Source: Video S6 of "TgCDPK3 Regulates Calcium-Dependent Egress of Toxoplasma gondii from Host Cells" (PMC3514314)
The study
The authors disrupt the gene for the kinase TgCDPK3 in Toxoplasma gondii, a parasite that multiplies inside host cells within a vacuole, and compare knockout (ΔTgCDPK3) and wild-type parasites in growth, motility, invasion and exit from host cells.

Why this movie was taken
To watch both strains in the same host cell. Human foreskin fibroblasts were infected with a 1:1 mix of ΔTgCDPK3 parasites and parasites with normal TgCDPK3 expressing cofilin-YFP, then grown for about 30 h. YFP marks the parasites with normal TgCDPK3; the knockouts carry no YFP. Two panels show the same field: left, transmitted light; right, fluorescence, taken to be YFP (the panels are not labelled). The calcium ionophore A23187 (8 µM), which raises calcium, is added at about 30 s (the methods say 25 s). One image every 5 s; printed clock in min:s, 00:00 to 04:05. No scale bar is visible in the frames supplied.

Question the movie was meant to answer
After ionophore addition, what do the YFP-expressing and the non-fluorescent parasites in a shared host cell each do, and when?

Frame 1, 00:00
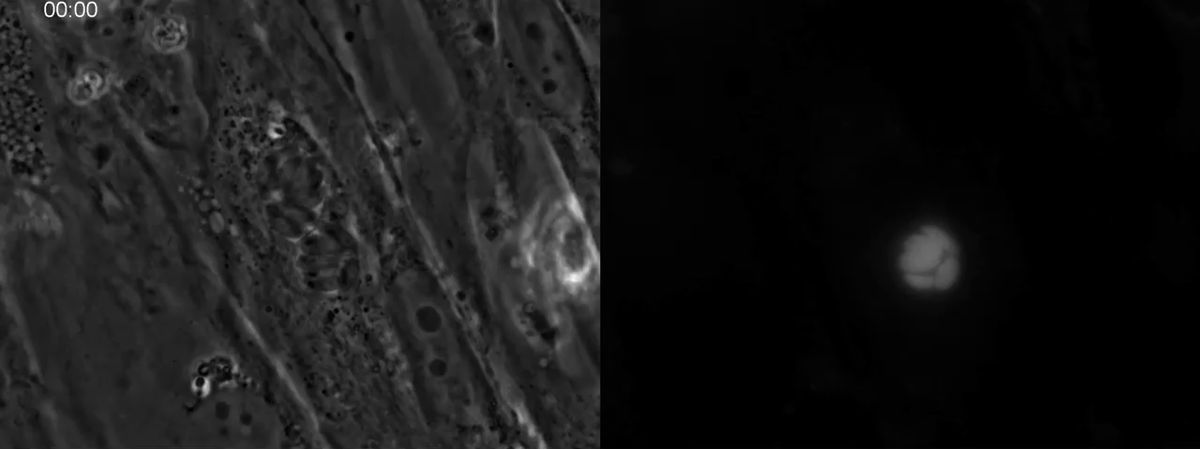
Toxoplasma tachyzoites are growing in a human fibroblast, each clone enclosed in a parasitophorous vacuole that shields it from the host cytoplasm and lets small nutrients through. Inside, they divide by building two daughters within each mother, so a vacuole normally holds the descendants of one invader. From other work, exit is an active process: parasite calcium rises, kinases of the CDPK family are activated, micronemes secrete adhesins and a perforin-like protein that helps break the vacuole membrane, and actin-myosin gliding drives the parasites out. A23187 triggers this by raising calcium directly, so the experiment asks whether parasites lacking TgCDPK3 can answer the same signal in the same host cell.

The ionophore has not yet been added, and the parasites are at rest. Cofilin-YFP marks one compact, rounded vacuole whose tightly packed parasites are separated by thin dark clefts, with the signal confined to the group, so these TgCDPK3-expressing parasites are still enclosed. Immediately beside it, apparently in the same granular fibroblast, transmitted light shows another cluster of plump, closely apposed parasites without YFP, presumably the knockouts. The fibroblast remains spread and elongated, giving an intact baseline. The movie tests exit, since both strains have evidently already invaded and multiplied.

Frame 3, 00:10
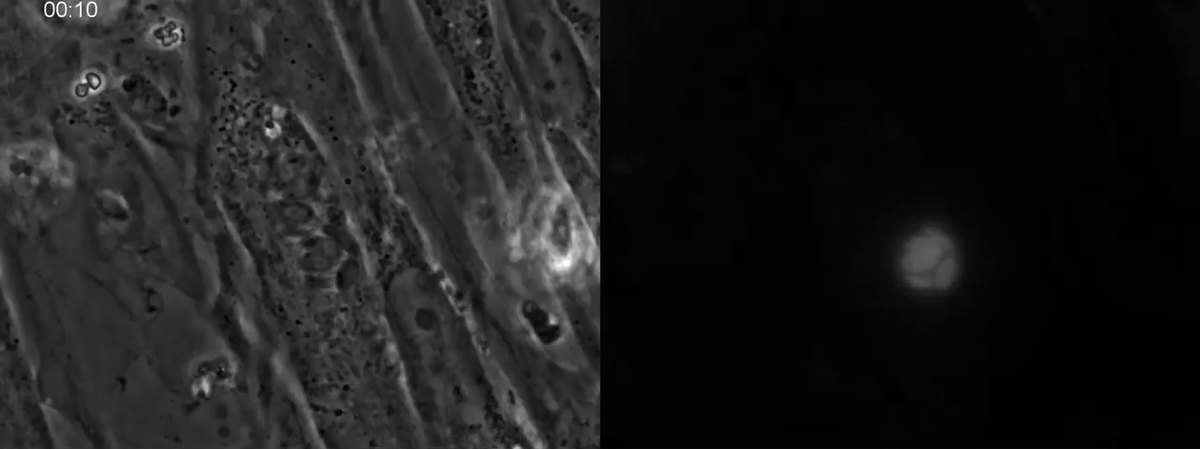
Both strains stay at rest inside the fibroblast, as expected before the ionophore is added. The cofilin-YFP parasites remain a compact, rounded group with the same dark clefts between neighbours, and no fluorescent parasite separates from it. The adjoining non-fluorescent cluster, presumably the knockouts, also keeps its place, and the host cell stays spread. The altered look of granules and cell edges appears across the whole field within the first 5 s and then holds, so it is most likely a refocus; the slightly softer YFP image should not be read as loss of cofilin-YFP or vacuole leakage.

This stillness suggests that the exit programme is off in both groups, probably because parasite calcium is near its resting level, although calcium is not measured here. Neither strain is already leaving spontaneously, so any movement soon after A23187 can be compared with a quiet baseline in both.

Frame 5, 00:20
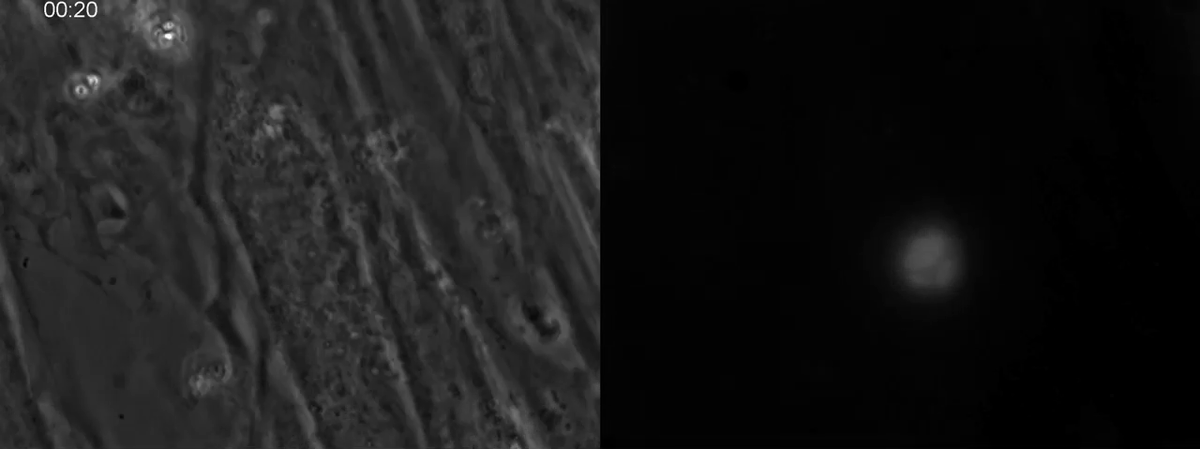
The cofilin-YFP parasites are still enclosed and inactive. The fluorescent group keeps its position, its rounded outline and traces of the clefts between neighbours, and no parasite moves away from it. This fits an exit programme that has not been triggered, since A23187 is due only at 25-30 s.

The knockouts, just alongside in the same fibroblast, also hold their place through 00:15. At 00:20 their outlines can no longer be made out, but granules and edges blur across the whole field at the same moment and the YFP group softens too. This is a focus shift, so it says nothing about parasite exit or vacuole breakdown. The fibroblast itself stays spread and elongated.

The bright material that shifts and disappears near a distant fibroblast carries no YFP and is probably loose material above the monolayer, rather than parasites leaving. The pre-ionophore baseline therefore remains quiet for the YFP parasites, and for the knockouts as far as they can be seen.

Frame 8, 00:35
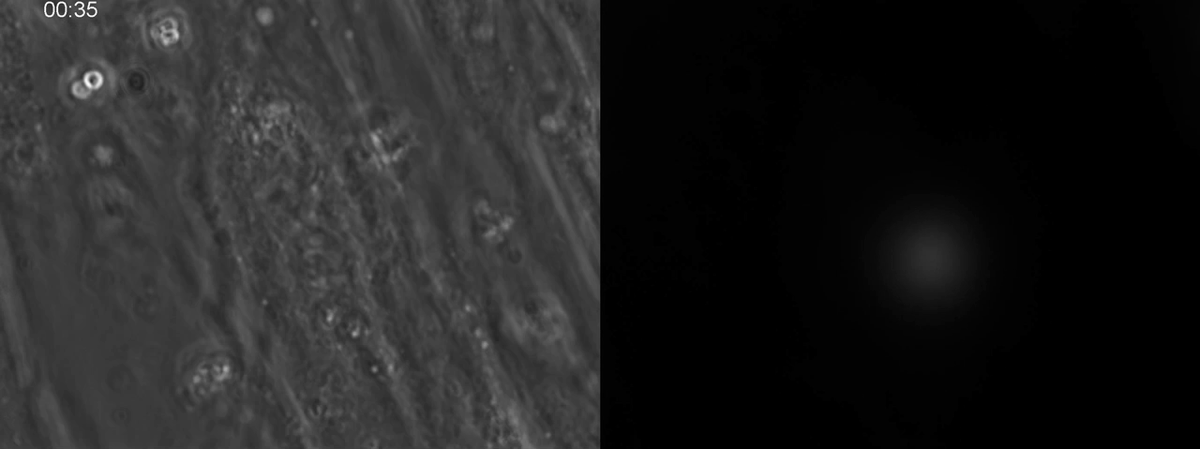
Both groups are still inside the fibroblast as the ionophore arrives, and neither shows a visible exit response yet. At 00:25, when focus briefly returns, the YFP vacuole and the adjoining non-fluorescent cluster, presumably the knockouts, are both still rounded, packed groups in the same granular host cell. This fills the gap left at 00:20 and confirms that the knockouts were in place at about the time A23187 was added.

By 00:35 the cofilin-YFP signal is a dim, wide glow, but it stays centred on the vacuole while the whole field defocuses, probably because adding the drug disturbed the focus. Dispersal would instead send separate fluorescent bodies outward, and vacuole rupture alone should not release cofilin, which lies inside the parasites.

A23187 is probably starting to raise calcium in both strains, upstream of kinase activation and microneme secretion. At this focus, early steps such as vacuole permeabilization or slight parasite movements could be missed in either group.

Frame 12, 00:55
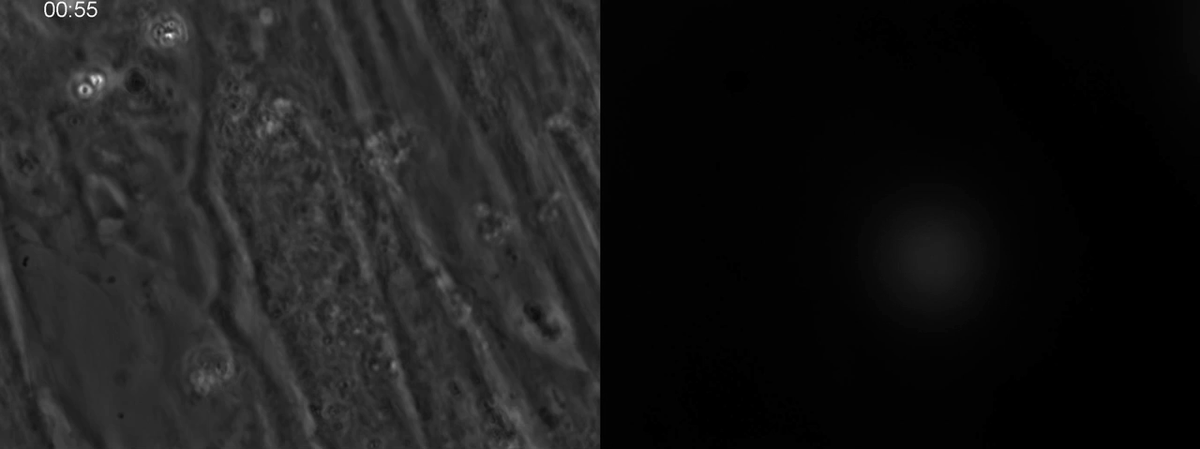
Neither strain leaves the fibroblast in the first 25-30 s after A23187, as far as focus allows. The cofilin-YFP signal remains a single glow centred on the original vacuole and sends out no separate fluorescent bodies, so no large-scale scattering of TgCDPK3-expressing parasites is evident. The glow is faint and broad, but it dims, partly recovers at 00:45 and dims again while focus jumps, so the dimming is not evidence of cofilin loss. Short movements within the group would be hidden.

The granular host cell and its neighbours are still spread when their edges sharpen at 00:40 and 00:55, so the ionophore has not caused obvious host collapse. At 00:40 transmitted light briefly resolves the parasites themselves: oval outlines fill both the YFP vacuole and the non-fluorescent area beside it, so the knockouts were still packed in place 10-15 s after the drug. By 00:55 they can no longer be outlined.

In other work, ionophore-induced exit takes from tens of seconds to minutes, as calcium signalling, microneme secretion and membrane permeabilization precede departure. Those steps may be under way in the YFP parasites, but this quiet period does not yet separate the strains.

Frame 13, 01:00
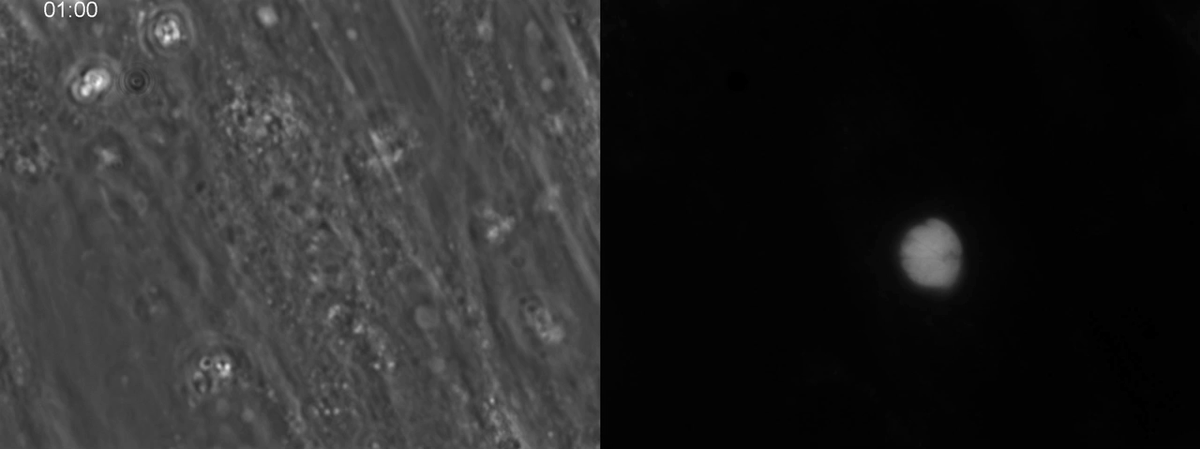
The TgCDPK3-expressing parasites are still packed inside their vacuole 30-35 s after A23187. With fluorescence back in focus, cofilin-YFP again fills one compact, rounded group with fine dark clefts between neighbours, and no fluorescent parasite lies outside it. This shows that no YFP parasite slipped out during the blurred period, and that the earlier dimming was not loss of cofilin-YFP. The protein stays within the parasites, so their own plasma membranes are probably intact.

The delay fits a trigger that must pass through several steps: calcium rises, kinases act, micronemes secrete, the vacuole membrane weakens, and only then does gliding carry parasites out. The vacuole membrane could already be leaking unseen, because cofilin-YFP marks the parasites and not the vacuole space. The small notch and corner on the group's outline are probably just individual parasite ends, not a parasite starting to leave.

Transmitted light is focused at another level, so only the fibroblast's broad, still-spread outline can be judged and the knockouts cannot be outlined. The strains cannot be compared at this moment.

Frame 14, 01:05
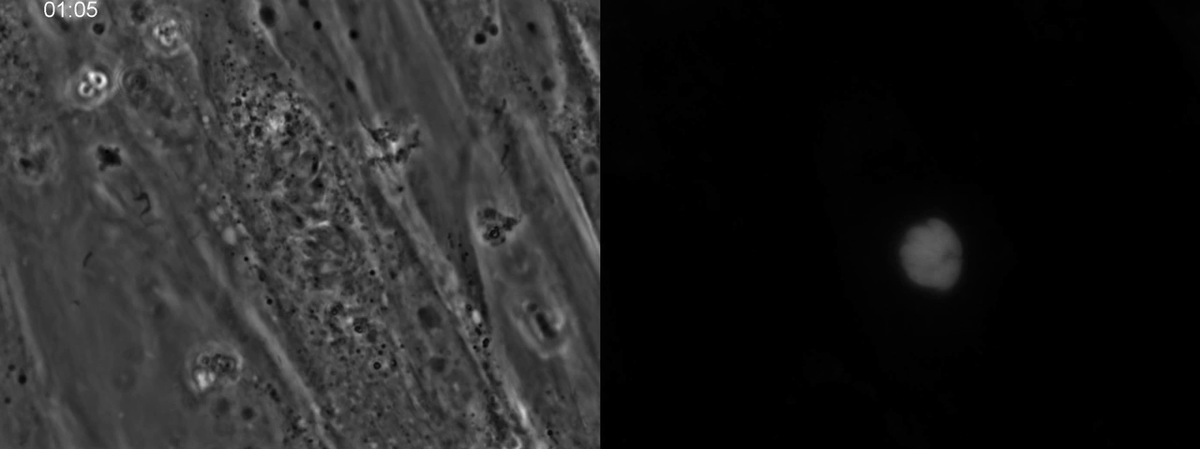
The TgCDPK3-expressing parasites have still not left their vacuole 35-40 s after A23187. Cofilin-YFP stays in one compact, rounded group with a few dark clefts, and no fluorescent parasite lies outside it. The signal is slightly dimmer, but the transmitted-light contrast changes across the whole field at the same moment, so this is a focus shift and not evidence of protein loss.

The fibroblast now shows its granules and edges clearly and remains spread, so the calcium rise expected from the ionophore has not made it visibly round up or collapse. Its crowded interior shows curved, closely packed outlines around and beside the YFP position, consistent with non-fluorescent parasites still being inside, though individual knockouts cannot be traced with confidence.

Both strains therefore still show no clear exit. The YFP parasites are probably in the signalling and secretion phase before gliding begins, but neither calcium nor vacuole permeability is reported here.

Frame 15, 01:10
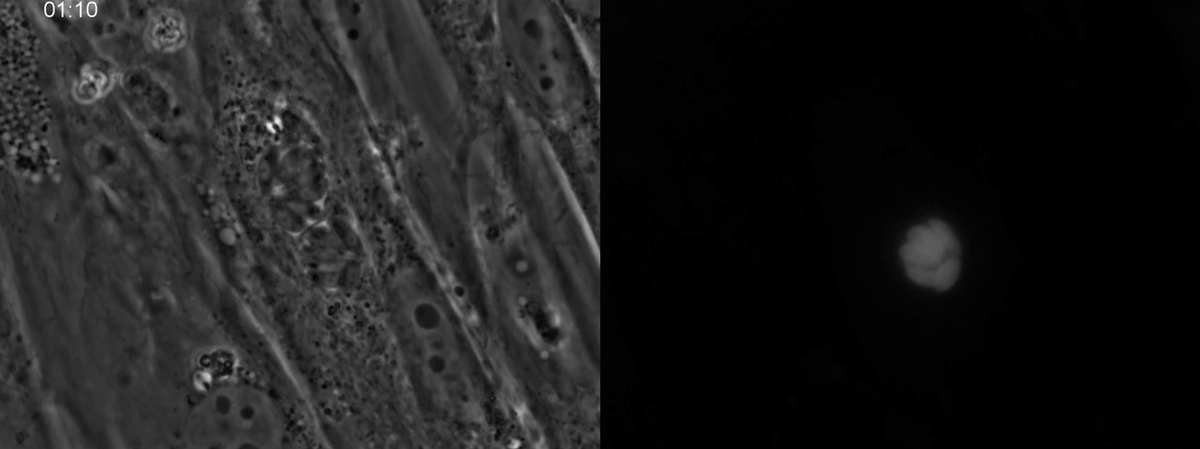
Both strains are still inside the shared fibroblast 40-45 s after A23187, and the knockouts can be assessed again. Transmitted light now resolves three adjoining clusters of plump, closely apposed parasites. The one coinciding with the cofilin-YFP signal holds the TgCDPK3-expressing parasites. The other two, a larger cluster and a smaller one lying between it and the YFP vacuole, carry no YFP and presumably hold the knockouts, perhaps in two vacuoles. The non-fluorescent parasites have therefore stayed in place.

The YFP parasites remain one tight group, with clearer clefts and a more lobed outline. Slight loosening or parasite movement before exit is possible, but the whole field refocuses at once: nucleoli of neighbouring fibroblasts also become distinct. Sharper focus is therefore the simpler explanation.

The fibroblast stays spread. The YFP parasites are probably still in the calcium-signalling and secretion phase, with no sustained outward gliding yet. Since neither strain has left, no effect of losing TgCDPK3 is visible so far.

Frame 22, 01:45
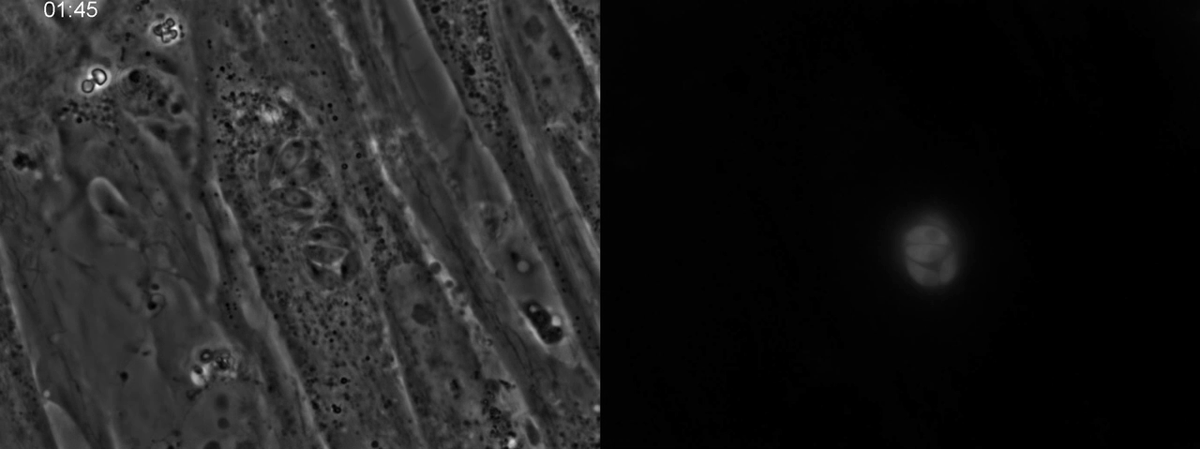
Neither strain has left the shared fibroblast by about 75-80 s after A23187, so the exit programme has not yet produced outward gliding in either. The TgCDPK3-expressing parasites remain a closed rosette: plump, cofilin-YFP-filled cells are separated by dark clefts that widen into a small gap, and none lies outside. A cleft lay in much the same part of the rosette before the drug, and it blurs at 01:20 and returns while the outer margin barely changes. It is therefore more likely the normal space between parasites seen at a different level than loosening before exit, although slight loosening remains possible. The dimmer YFP at 01:45 is not evidence of leakage, because signal still ends at each parasite's edge and the focus keeps shifting.

The non-fluorescent parasites, presumably the knockouts, also stay in place beside it, as oval outlines in two small groups.

The YFP parasites are probably still below the threshold of secretion, membrane weakening or motor activation needed to leave. The strains have not yet diverged.

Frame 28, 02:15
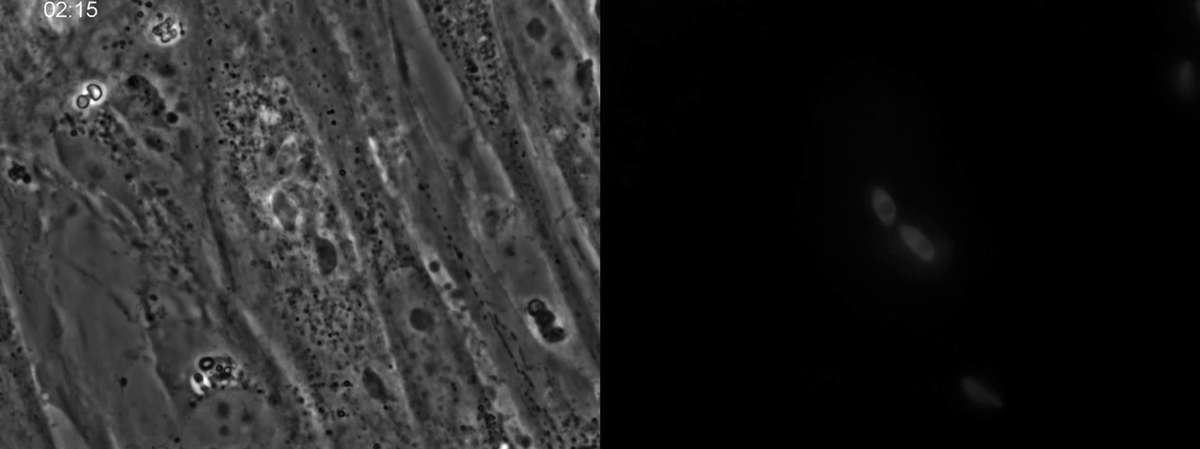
The TgCDPK3-expressing parasites have switched to active exit, about 80 s after A23187. One slides out of the rosette at 01:50, is clear of it by 01:55, and travels along the fibroblast's long axis at roughly half a body length every 5 s. The rest stay packed until 02:00, spread toward the knockouts at 02:05, and by 02:15 are separate spindle-shaped cells. Another YFP parasite, from beyond the field, appears at its far edge at 01:50, so TgCDPK3-expressing parasites elsewhere are probably responding at about the same time. Staggered departure and sustained travel fit motor-driven gliding rather than passive spilling, with the vacuole membrane probably already breached. Cofilin-YFP stays within each visible parasite; those missing have probably left the focal plane.

The shared host changes too. From 02:10 to 02:15 its cytoplasm brightens relative to neighbouring cells and its granules stand out, probably because the departing parasites have breached it and cytosol is being lost, although no leakage is measured.

The non-fluorescent parasites, presumably knockouts, still form oval outlines at 02:15, with no clear exodus. The strains are diverging. In other work, losing TgCDPK3 does not delay calcium release (PMC9624417), so the block is probably downstream of it.

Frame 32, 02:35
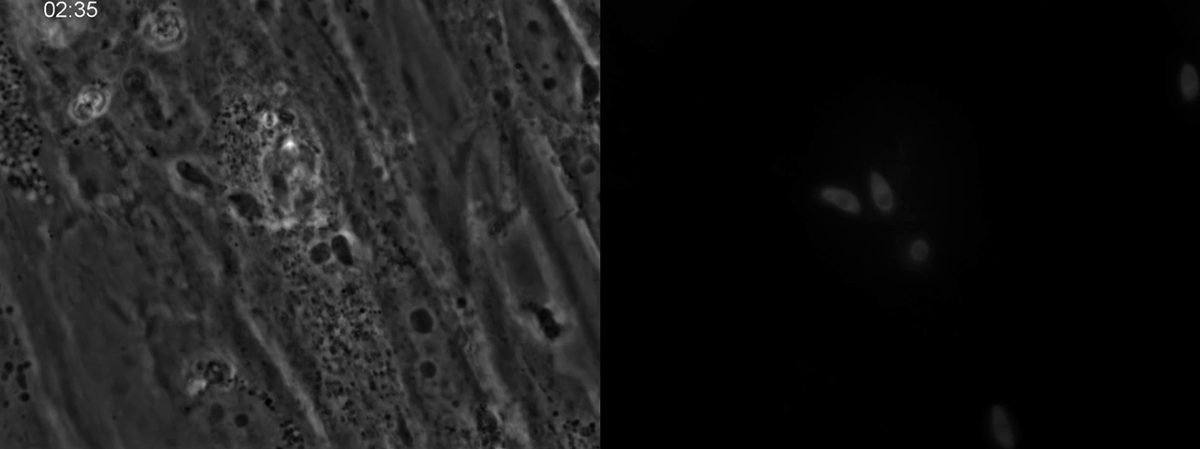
The non-fluorescent parasites, presumably the knockouts, have begun to leave, about 35 s after the first YFP parasite but only about 20 s after the YFP rosette broke open. At 02:25 a dark, spindle-shaped parasite without cofilin-YFP appears at the upper edge of the disturbed region. By 02:30 what is probably the same cell is at the host's flank, and by 02:35 it lies over or in the neighbouring fibroblast, after about one body length or more in 5 s. A second dark body without matching signal lies beside a rounded YFP parasite, perhaps seen end-on. Oval outlines remain behind, so not all have left.

This brisk movement suggests the gliding motor can work without TgCDPK3. The exit comes sooner than expected for knockouts acting alone: in other work TgCDPK3 mutants begin to leave only 3-4 min after ionophore (PMC4063958). The YFP parasites may therefore have helped, by tearing membranes or by letting potassium escape from the host, since a fall in potassium triggers microneme secretion (PMC4223073). Eventual compensation by another kinase remains possible.

The leading YFP parasite stops after 02:25, while others stay near their former vacuole, so gliding is intermittent. Their retained cofilin-YFP indicates intact parasites.

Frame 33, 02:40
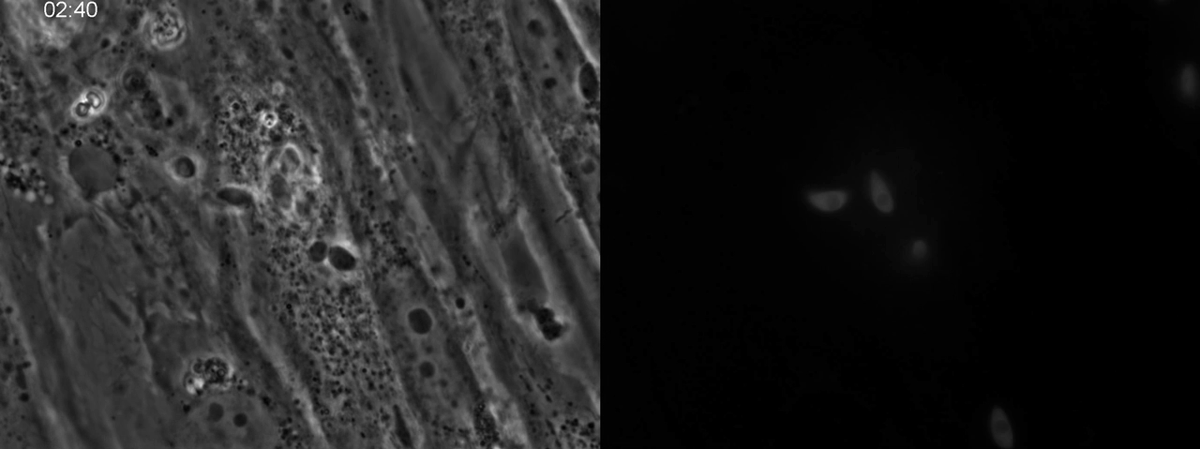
Both strains are now changing posture more than travelling, as if the parasites are probing and turning between bouts of gliding. The leading non-fluorescent parasite, presumably a knockout, goes from an elongated to a round, haloed profile in 5 s while its centre shifts only about a third of a body length. It has probably tipped up on end, a posture seen in Toxoplasma's upright twirling, though one frame cannot show spinning, and brief rounding of the cell is also possible. Near the other end of the vacuole area, a second non-fluorescent parasite swings to a new angle beside its rounded YFP neighbour.

A YFP parasite at the host's flank straightens across the cell edge, curves into a crescent and edges outward, while another stays within the disturbed region and the distant ones hardly move. A non-fluorescent oval outline persists there, either a knockout still inside or vacuole remnants. Turning in both strains supports a working motor without TgCDPK3, leaving timing of exit as the clearer difference.

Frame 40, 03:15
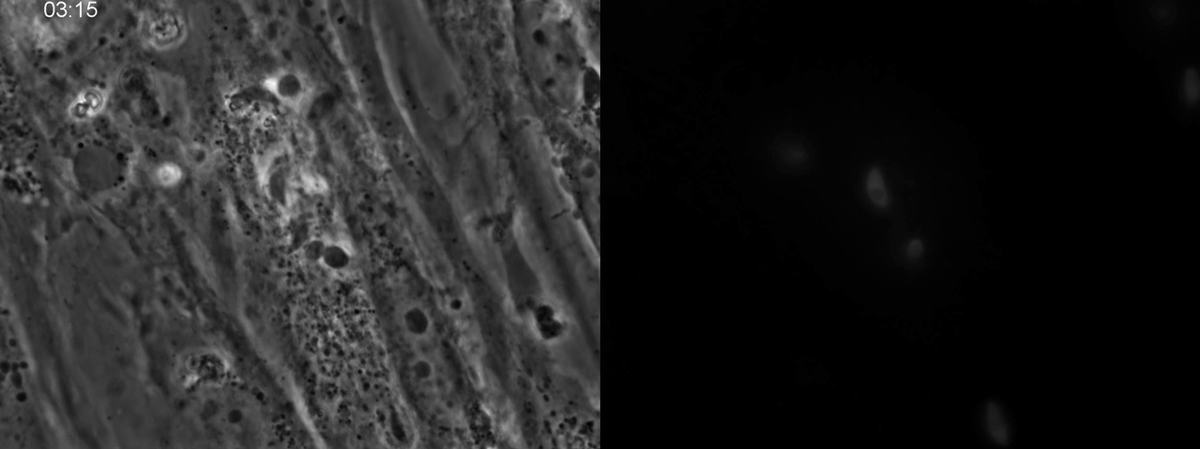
The knockouts are now leaving as a second, later wave, about a minute after the first YFP parasite. A dark body without cofilin-YFP shows at the upper end of the disturbed vacuole area at 02:50. It is distinct by 03:00, and by 03:10 two elongated non-fluorescent parasites are separating, one toward the host's edge. At 03:15 three such profiles fan out there, one round and haloed. The oval outlines noted earlier therefore probably included parasites still inside, rather than vacuole remnants alone. Sliding and reorientation within 5-10 s again suggest a working motor, so losing TgCDPK3 probably slows exit signalling, though YFP parasites may have opened the way.

The YFP parasite at the host's flank stays until 02:50, swings about a quarter turn by 03:00, then shrinks to a round profile and a faint glow. It has probably tipped upright and left the focal plane. The first knockout stays in place, bright and rounded, probably also out of focus. Two other YFP parasites near the old vacuole barely move.

